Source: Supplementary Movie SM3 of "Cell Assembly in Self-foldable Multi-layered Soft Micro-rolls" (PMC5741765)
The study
The authors make micropatterned, transparent thin films from two polymers of different stiffness, silk fibroin and parylene-C, on a sacrificial layer of calcium alginate hydrogel. They test how the films behave when released and whether they can be used to handle and culture adherent cells.

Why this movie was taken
It belongs to the tests with mammalian cell lines. Cells in suspension are placed over an array of rectangular films, and EDTA is added to dissolve the alginate under the films. The text names CHO (hamster ovary) and HEK (human embryonic kidney) cells for these tests; which one is filmed here is not stated. Imaging is phase contrast, according to the opening label; no fluorescent marker is mentioned. The rectangular outlines are the patterned films. Playback is marked 8×; no clock is printed, and the moment of EDTA addition is not given. Scale bar 100 µm; the magnification differs between the first and last frames, so the movie may contain more than one clip or field.

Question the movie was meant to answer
What happens to the films, and to the cells on and between them, when the layer underneath is dissolved?

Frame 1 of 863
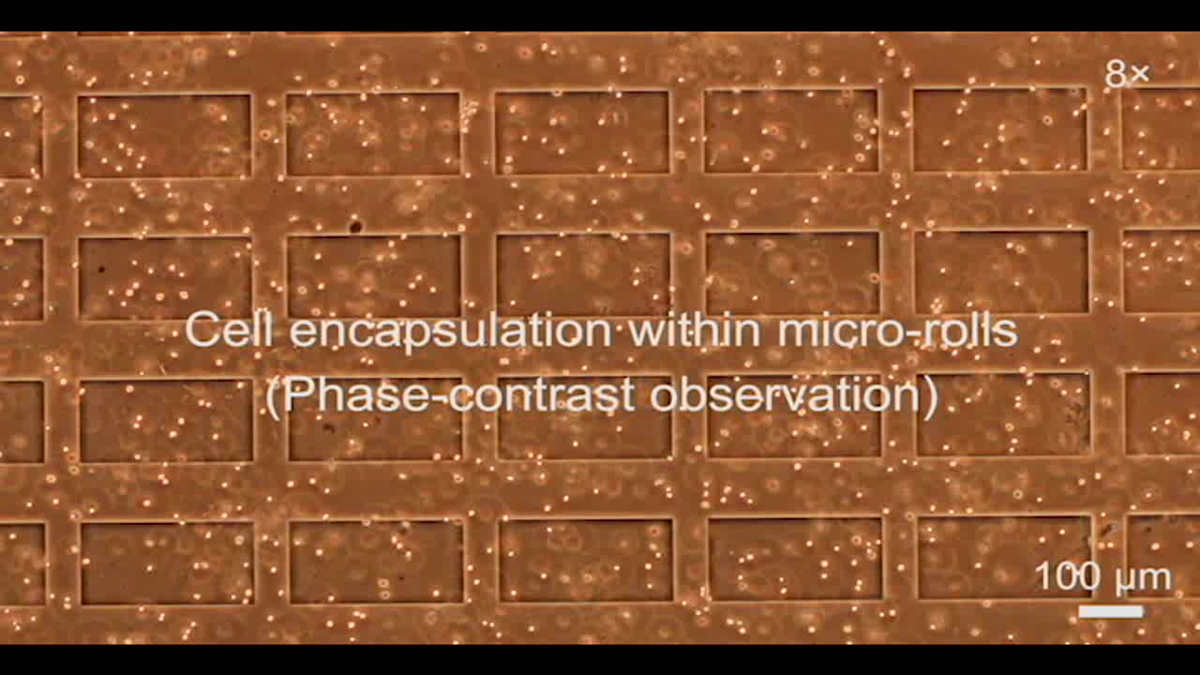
The system is a suspension of mammalian cells, CHO or HEK, settling over thin rectangular bilayers of silk fibroin and parylene-C that are held flat by calcium alginate. Calcium ions crosslink the alginate chains; EDTA should chelate that calcium, turn the gel back into soluble polymer and free the films. Because the two layers differ in stiffness, a freed film can relieve its internal stress by bending, and the title says it will form a roll around cells. The experiment therefore asks whether passive cells can be captured by the film's own folding. EDTA also removes the divalent cations that integrins and cadherins need, so cells released this way would probably rely little on adhesion to stay in place.

At this moment the films, roughly 270 by 130 µm, are all still flat and in register, so the alginate still anchors them, whether or not EDTA has already been added. The cells are round and refractile, with no spread edges or protrusions, as expected before attachment. They lie on films and in the gaps alike, so they have landed without preference. Many sharp bright cells sit near the film plane, while blurred rings are probably cells at other depths, still sinking.

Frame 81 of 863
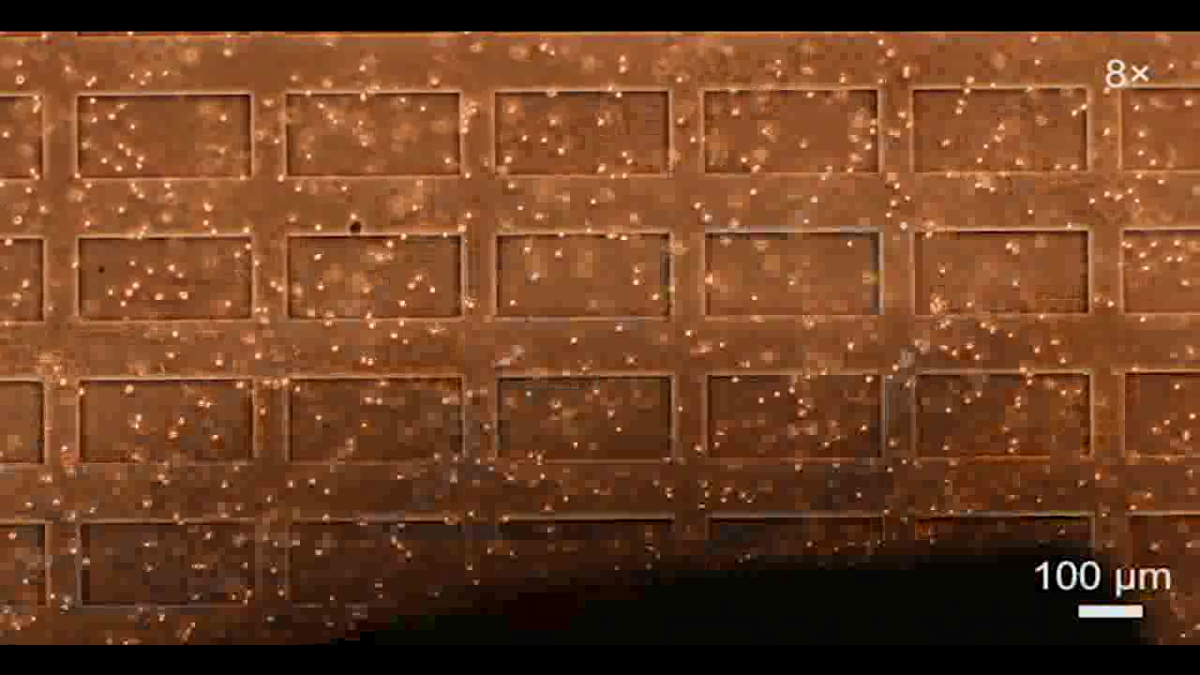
The films and cells are still in their anchored state: every rectangle keeps its flat outline and place in the array, so the calcium-crosslinked alginate beneath still outweighs any bending stress in the bilayers. Sharp round cells can be matched to their starting positions, both on films and in the gaps. Most of this interval is one held picture, however, so only its last few frames test whether cells move. Over those frames the sharp cells stay put, consistent with cells resting on the surface, but it is unclear whether they are weakly attached or simply held by gravity. They remain rounded, with no visible spreading.

A large, dark, blurred object now enters from one side. It is probably a pipette bringing EDTA, and its shadow dims the nearby films without indicating any change in the gel. If so, calcium chelation is about to begin, and EDTA must still diffuse into the alginate before films can lift.

Whether the blurred cells are sinking cannot be judged here, because so little real time is shown.

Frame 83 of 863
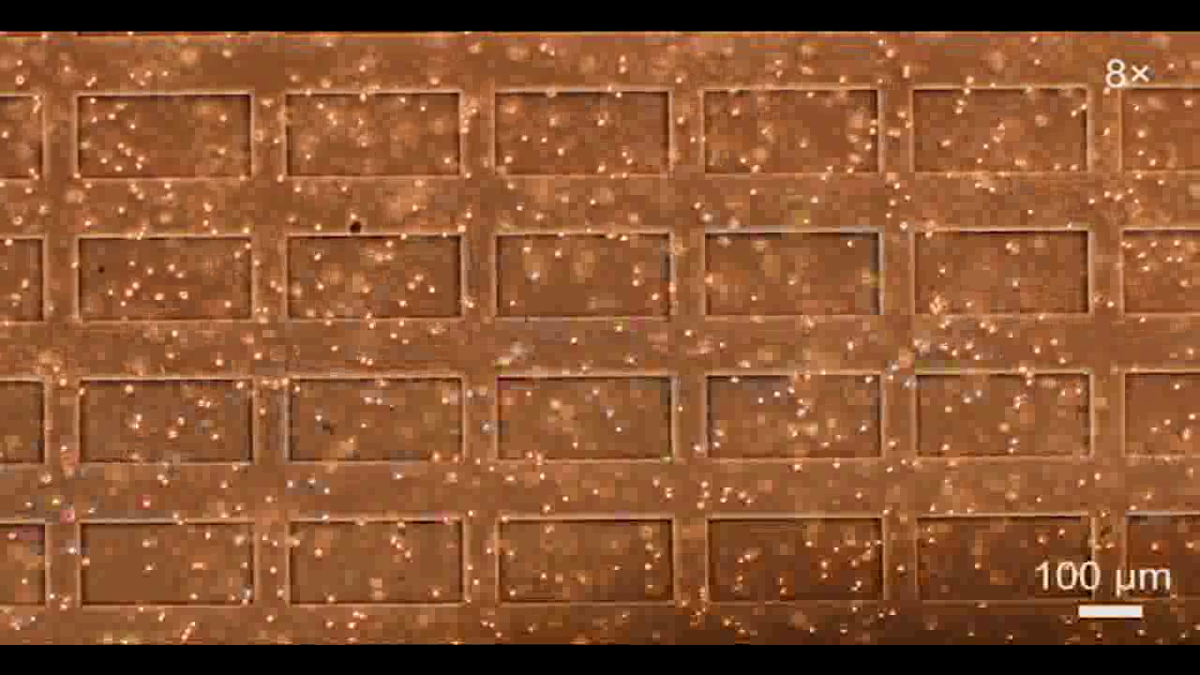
The films and cells have not responded: the alginate still holds every rectangle flat and in register, including the nearest row, which comes back into view as the dark object withdraws. The brightening there is only the shadow lifting, not a change in the gel.

Even in the gaps and on the films closest to the object, the round cells keep the same positions and groupings. Any liquid released so far has therefore not produced enough flow at the film surface to move them. Fluid slows close to a surface, so cells resting there can stay put under gentle flow. Weak attachment could also hold them, and the frames cannot separate the two.

If the object was a pipette, its brief visit fits EDTA delivery, but no dispensing is visible. Even if EDTA is now present, this short interval probably leaves little time for it to diffuse in and strip calcium from the alginate, so flat films do not argue against its addition.

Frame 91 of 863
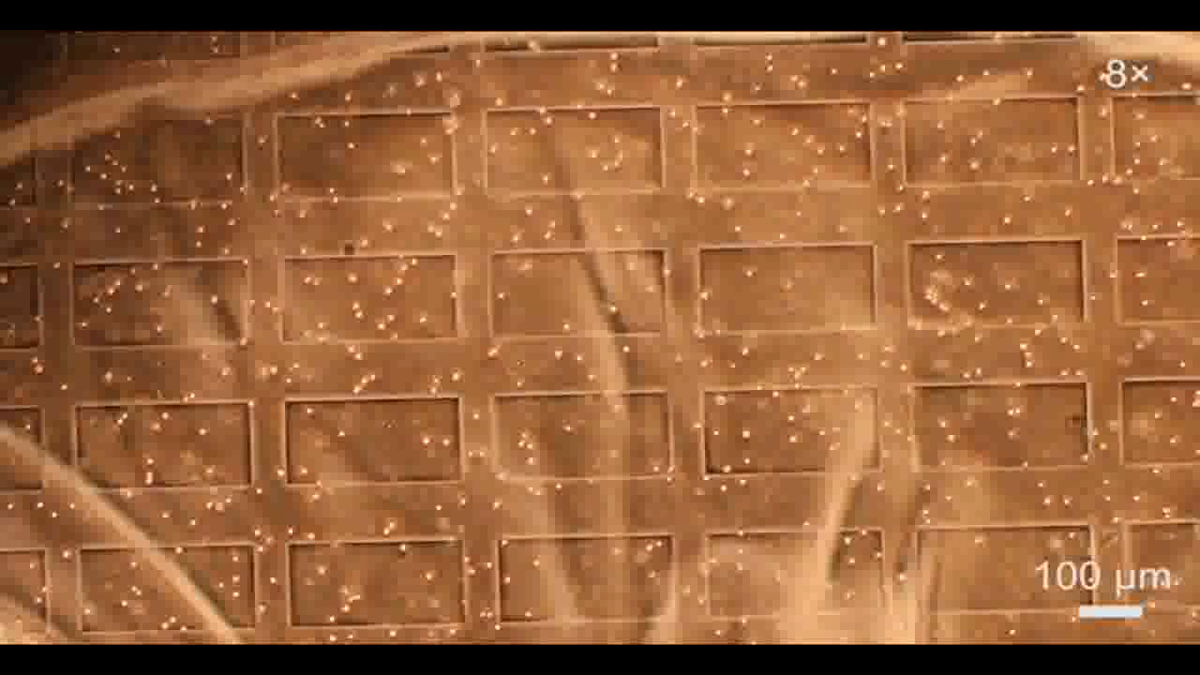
The liquid over the films is now being mixed, probably because EDTA solution is entering. Broad streaks suddenly cross films and gaps alike, as expected where two solutions of different refractive index meet before blending. The whole array has shifted by roughly 15–40 µm and turned by about 1°. A rigid shift and turn of this kind points to a nudge of the dish more than to refraction, and no single film has lifted or curled. The alginate therefore still holds the films, since EDTA has yet to diffuse in and chelate its calcium.

The cells respond first. Most blurred, out-of-focus cells have vanished, which suggests flow swept away those above the surface, though optical distortion may hide some. Many sharp, round cells remain on films and in gaps, but several groupings on the films are rearranged, so at least some cells were only loosely held. A dark particle beside one film kept its place.

My earlier reading of the dark object as the EDTA delivery now looks less likely; this disturbance is a better candidate.

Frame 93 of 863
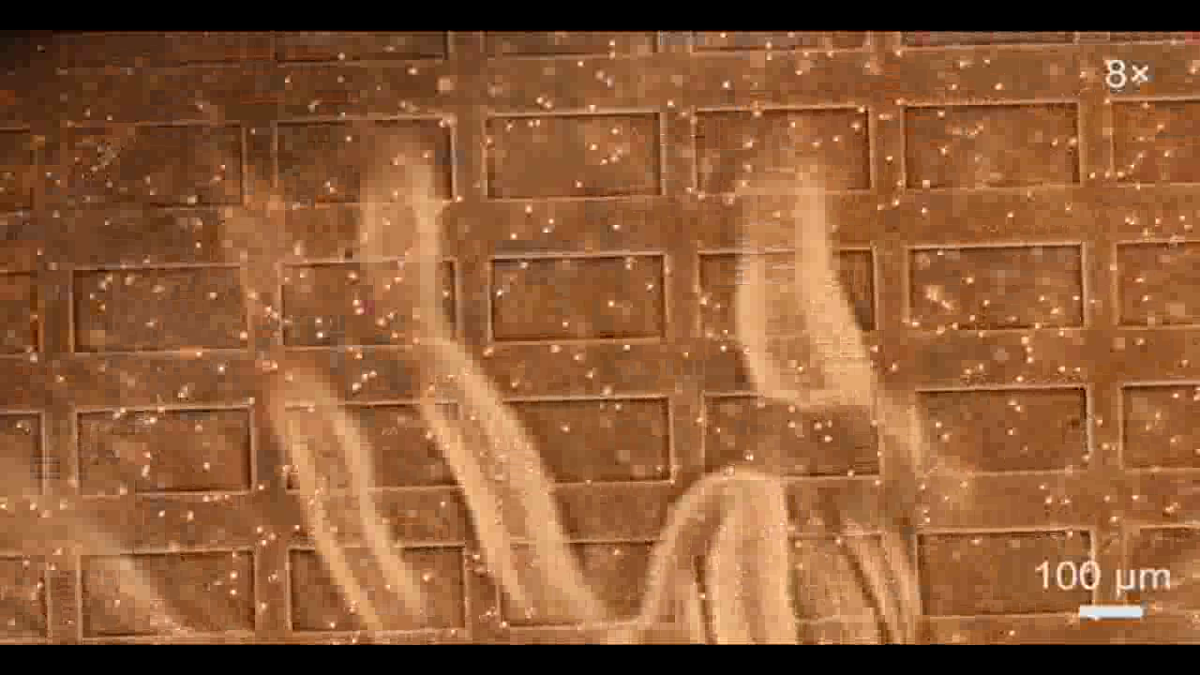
The liquid above the films is still mixing vigorously, and its flow now reaches the cells lying at the surface. The streaks have regrouped into broad, folded plumes, some with rounded heads, as expected when a solution of different refractive index pushes into the medium before blending. This supports EDTA entering now, although nothing identifies the solution directly.

Where the view is clear between plumes, a recognisable group on one left-hand film and cells in the gap below it keep almost unchanged spacing, but they slip together by about 15–20 µm, a little more than a cell diameter, relative to the film's own edges. Drag on loosely held cells explains a shared slip best, so gravity probably holds them more than adhesion does. Cells beneath the plumes are too distorted to judge.

Every visible film edge remains straight and flat, so the alginate still anchors the bilayers. Mixing brings chelator to the surface, but it must still diffuse beneath each film and remove enough calcium to loosen the gel.

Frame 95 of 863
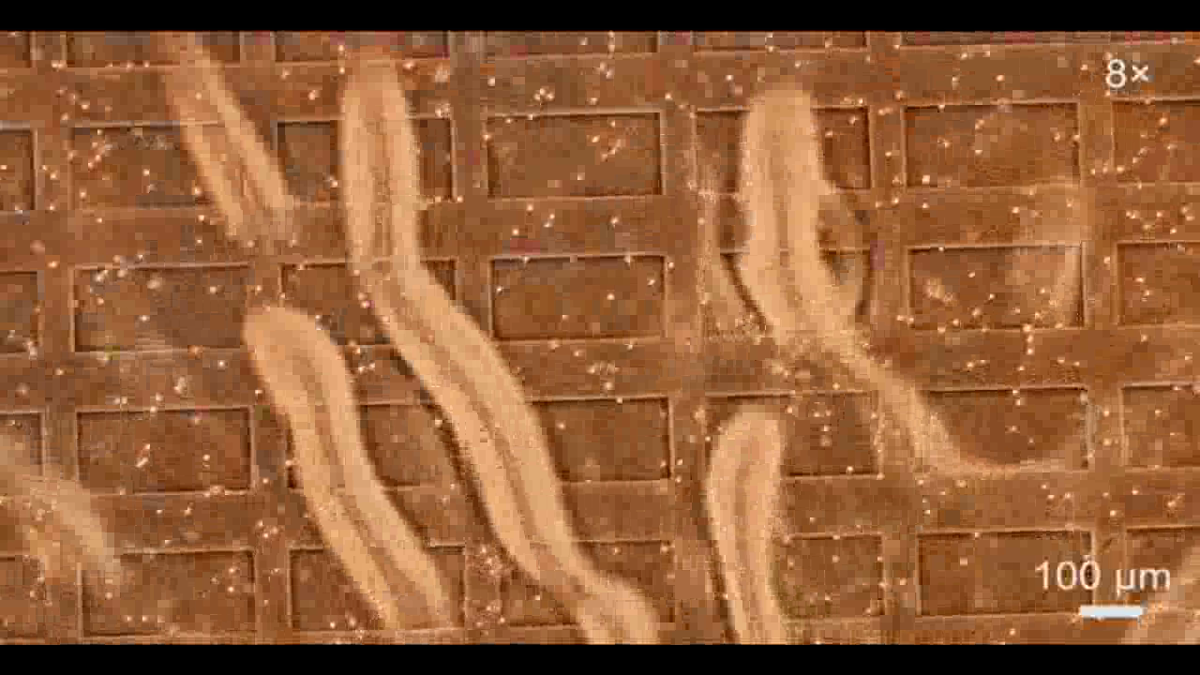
The cells are loosely held enough to be carried by the flow. On films and in the gap in the left part of the array, recognisable groups keep their spacing but slip together again, by roughly a cell diameter or less, relative to straight film edges that stay put. Refraction should displace a film edge along with its neighbouring cells, so real drag is the better explanation. The slip continues in the same direction as just before, which suggests that gravity holds these cells more than adhesion does. Some cells may still be attached elsewhere.

Above them, the entering solution, probably EDTA, has drawn into sharper, round-headed fingers. Some heads seem to advance in roughly the direction of the cell drift. Such distinct boundaries mean the liquids remain poorly blended, so chelator probably reaches different films unevenly. Every visible film is still flat and in register, so the alginate still holds.

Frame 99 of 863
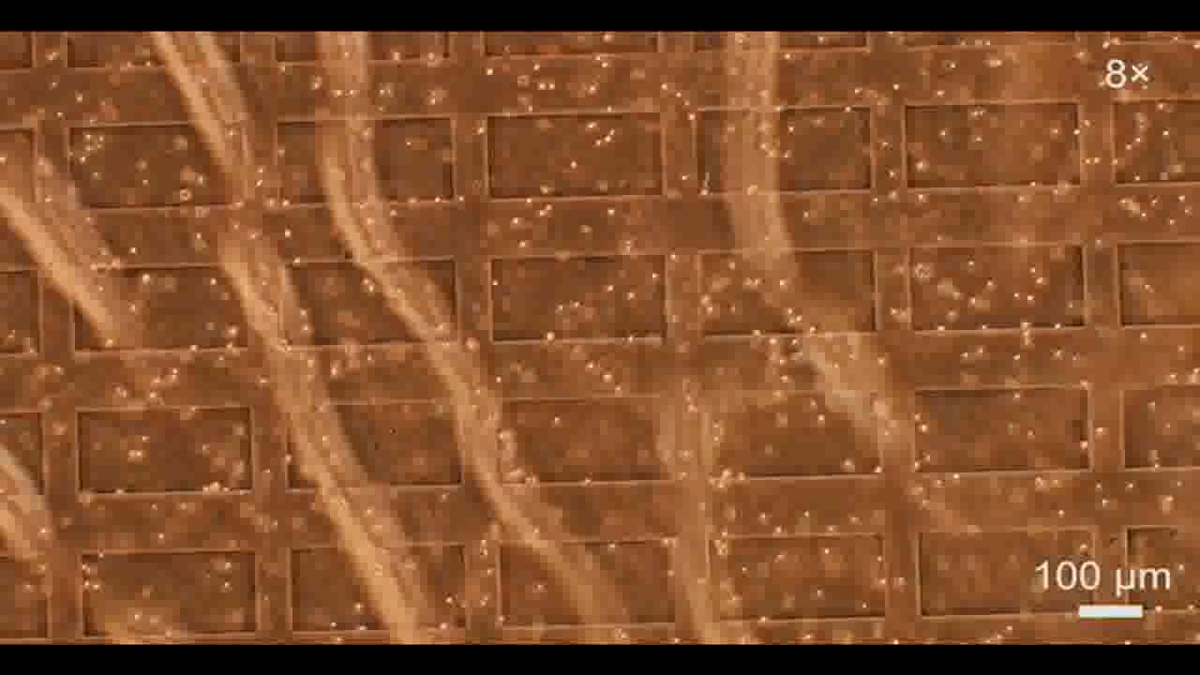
The entering solution, probably EDTA, is now blending into the medium. The plumes first keep distinct, rounded heads, then narrow and fade into faint ribbons. Flow probably stretches them thin enough for diffusion to smooth the remaining refractive-index differences, so chelator should be reaching the array more evenly, though its concentration is not visible.

The cells remain round and are still being redistributed. A lone cell on a central film and a small group in the gap beside it keep nearly the same places, but extra sharp cells appear on neighbouring films, and many blurred cells are again visible across films and gaps. Flow may have brought cells in or lifted some off the surface, while clearer optics and less compression may reveal others. My frame 91 reading that most out-of-focus cells had been swept away is therefore weakened.

The films keep straight edges and their array spacing, so enough calcium-crosslinked alginate still holds them flat.

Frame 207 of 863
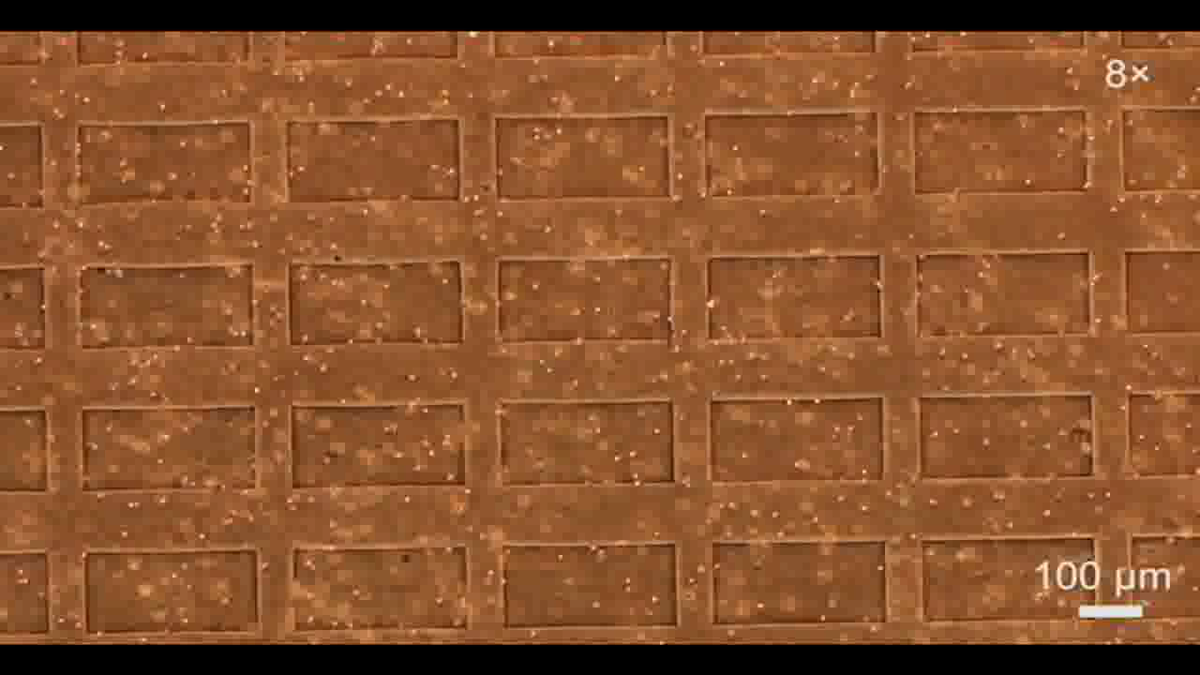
The liquid at the film surface has become calm and well mixed, so the system has moved from delivery of the solution, probably EDTA, to a slower phase of chelation. A last bright stream crosses the right side just as the first plumes fade, so delivery was not a single pulse; after that, no refractive-index boundaries remain. Chelator must now diffuse into the alginate and strip out its calcium. In the study's labelled films (Supplementary Movie SM1) the alginate lies only under each film and not in the gaps, so chelator probably enters from the film edges before reaching beneath the centres.

The cells are redistributed while mixing ends, then settle: on one film left of centre, a group near one short edge broadly keeps its arrangement through the later part of the interval. Cells that the flow could move now stay put, which fits gravity holding them where the liquid is nearly still, although weak attachment is possible. They remain round, and blurred cells at other depths still drift slowly, so the liquid higher up has not stopped.

The films keep their outlines and spacing. A few edges look slightly uneven, but too little to call lifting. Enough gel or residual contact therefore still restrains the bilayers, although calcium may already be leaving unseen.

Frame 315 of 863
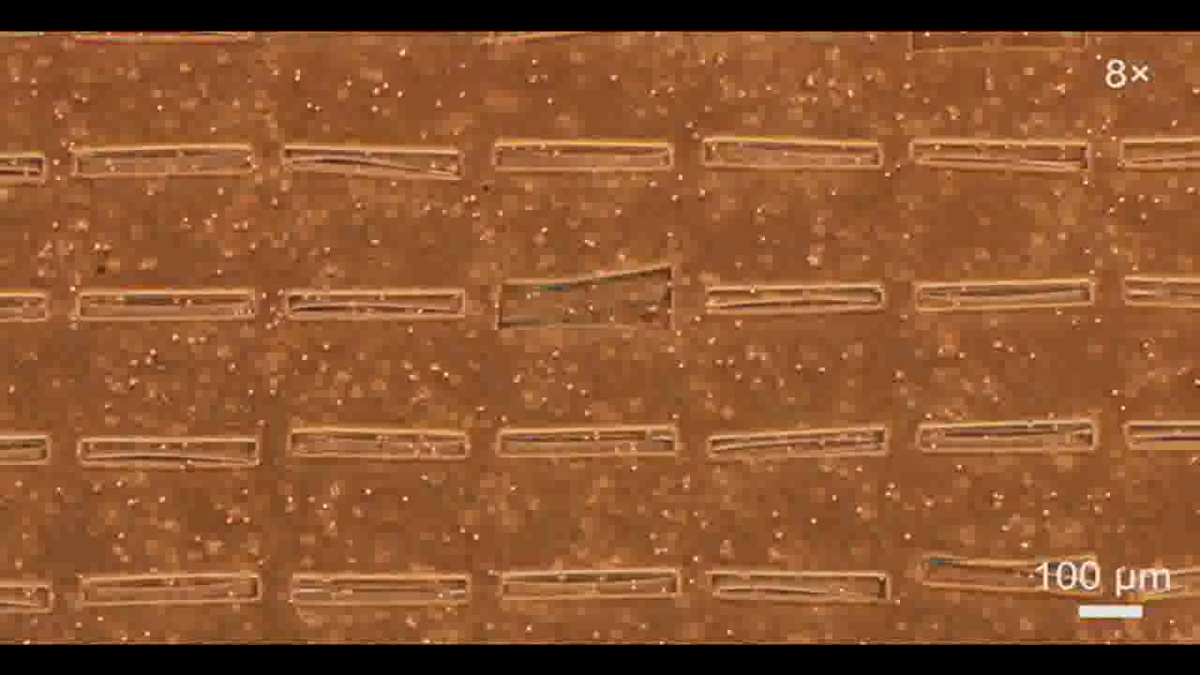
The films are now released and roll themselves up, so the alginate has lost enough calcium to stop holding them. Long edges first bow inward, then each sheet closes around its long axis, often with one end leading, as the stress between silk fibroin and parylene-C is relieved. Width falls from about 130 to 45 µm while length is kept, which fits roughly one turn of film.

Release sweeps from left to right. Neighbouring films can differ sharply: a central film stays open long after those around it, and it and one lower-right film are still closing. Each roll forms quickly once freed, suggesting that gel loss, not bending, sets the timing. This weakens my frame 99 idea of even chelator delivery.

Many gap cells keep their groupings, while strips vacated by film look sparser. Bright bodies lie along the rolls, so the folding edges probably gathered cells resting on them, although inside and on top cannot be separated. Blurred bodies, probably cells higher in the liquid, stream slowly past, yet the rolls remain near their films' midlines, implying weak flow at the surface or residual contact.

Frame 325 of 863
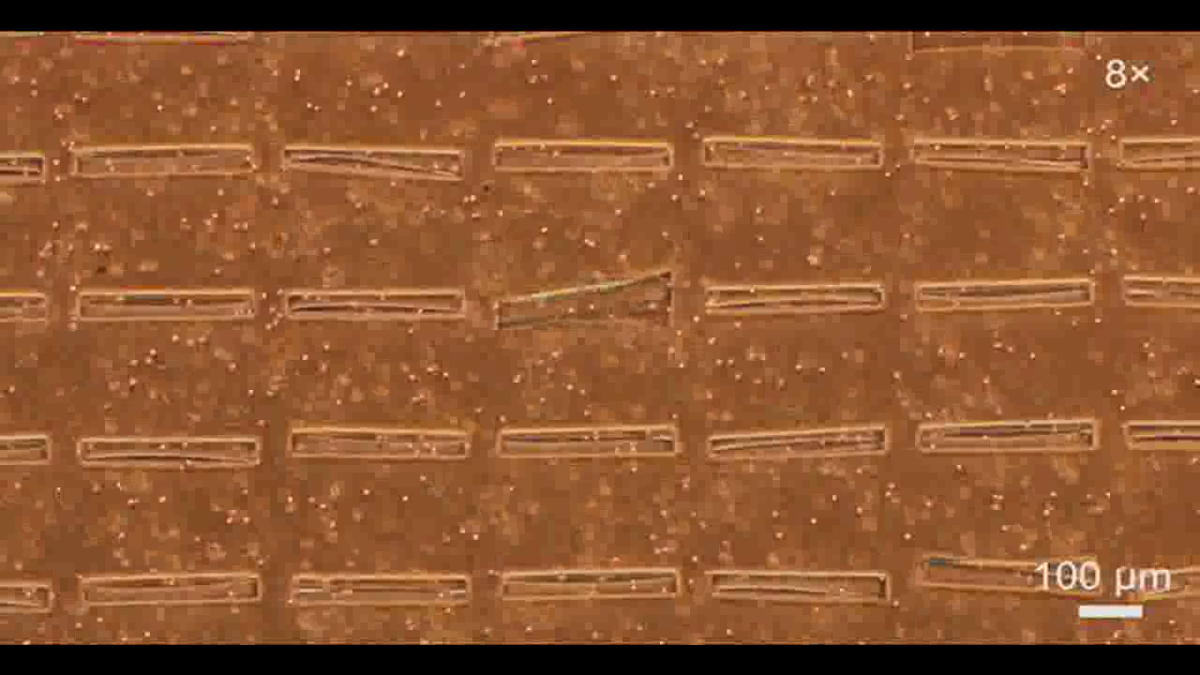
The last central film is now closing, so the alginate beneath it has let go enough for the bilayer's built-in stress to curl the sheet. Both long edges move inward, but one end leads: it narrows from about 80 to 45 µm, close to the width of the finished rolls, while the other end is still roughly 70 µm wide. The sheet is therefore twisted into a wedge. Probably the leading end lost its calcium-crosslinked gel first and the trailing end is still held by residual gel, although uneven curling of a fully freed sheet could look similar.

The finished rolls do not tighten or reopen, which suggests their bending stress is largely relieved. The partly closed lower-right film barely changes, perhaps because gel still restrains it.

Round cells in the surrounding gaps stay put as the film closes, so its motion stirs the liquid little. A few bright bodies, probably cells, remain within the narrowing sheet, but whether they are being enclosed or lie above it cannot be told.

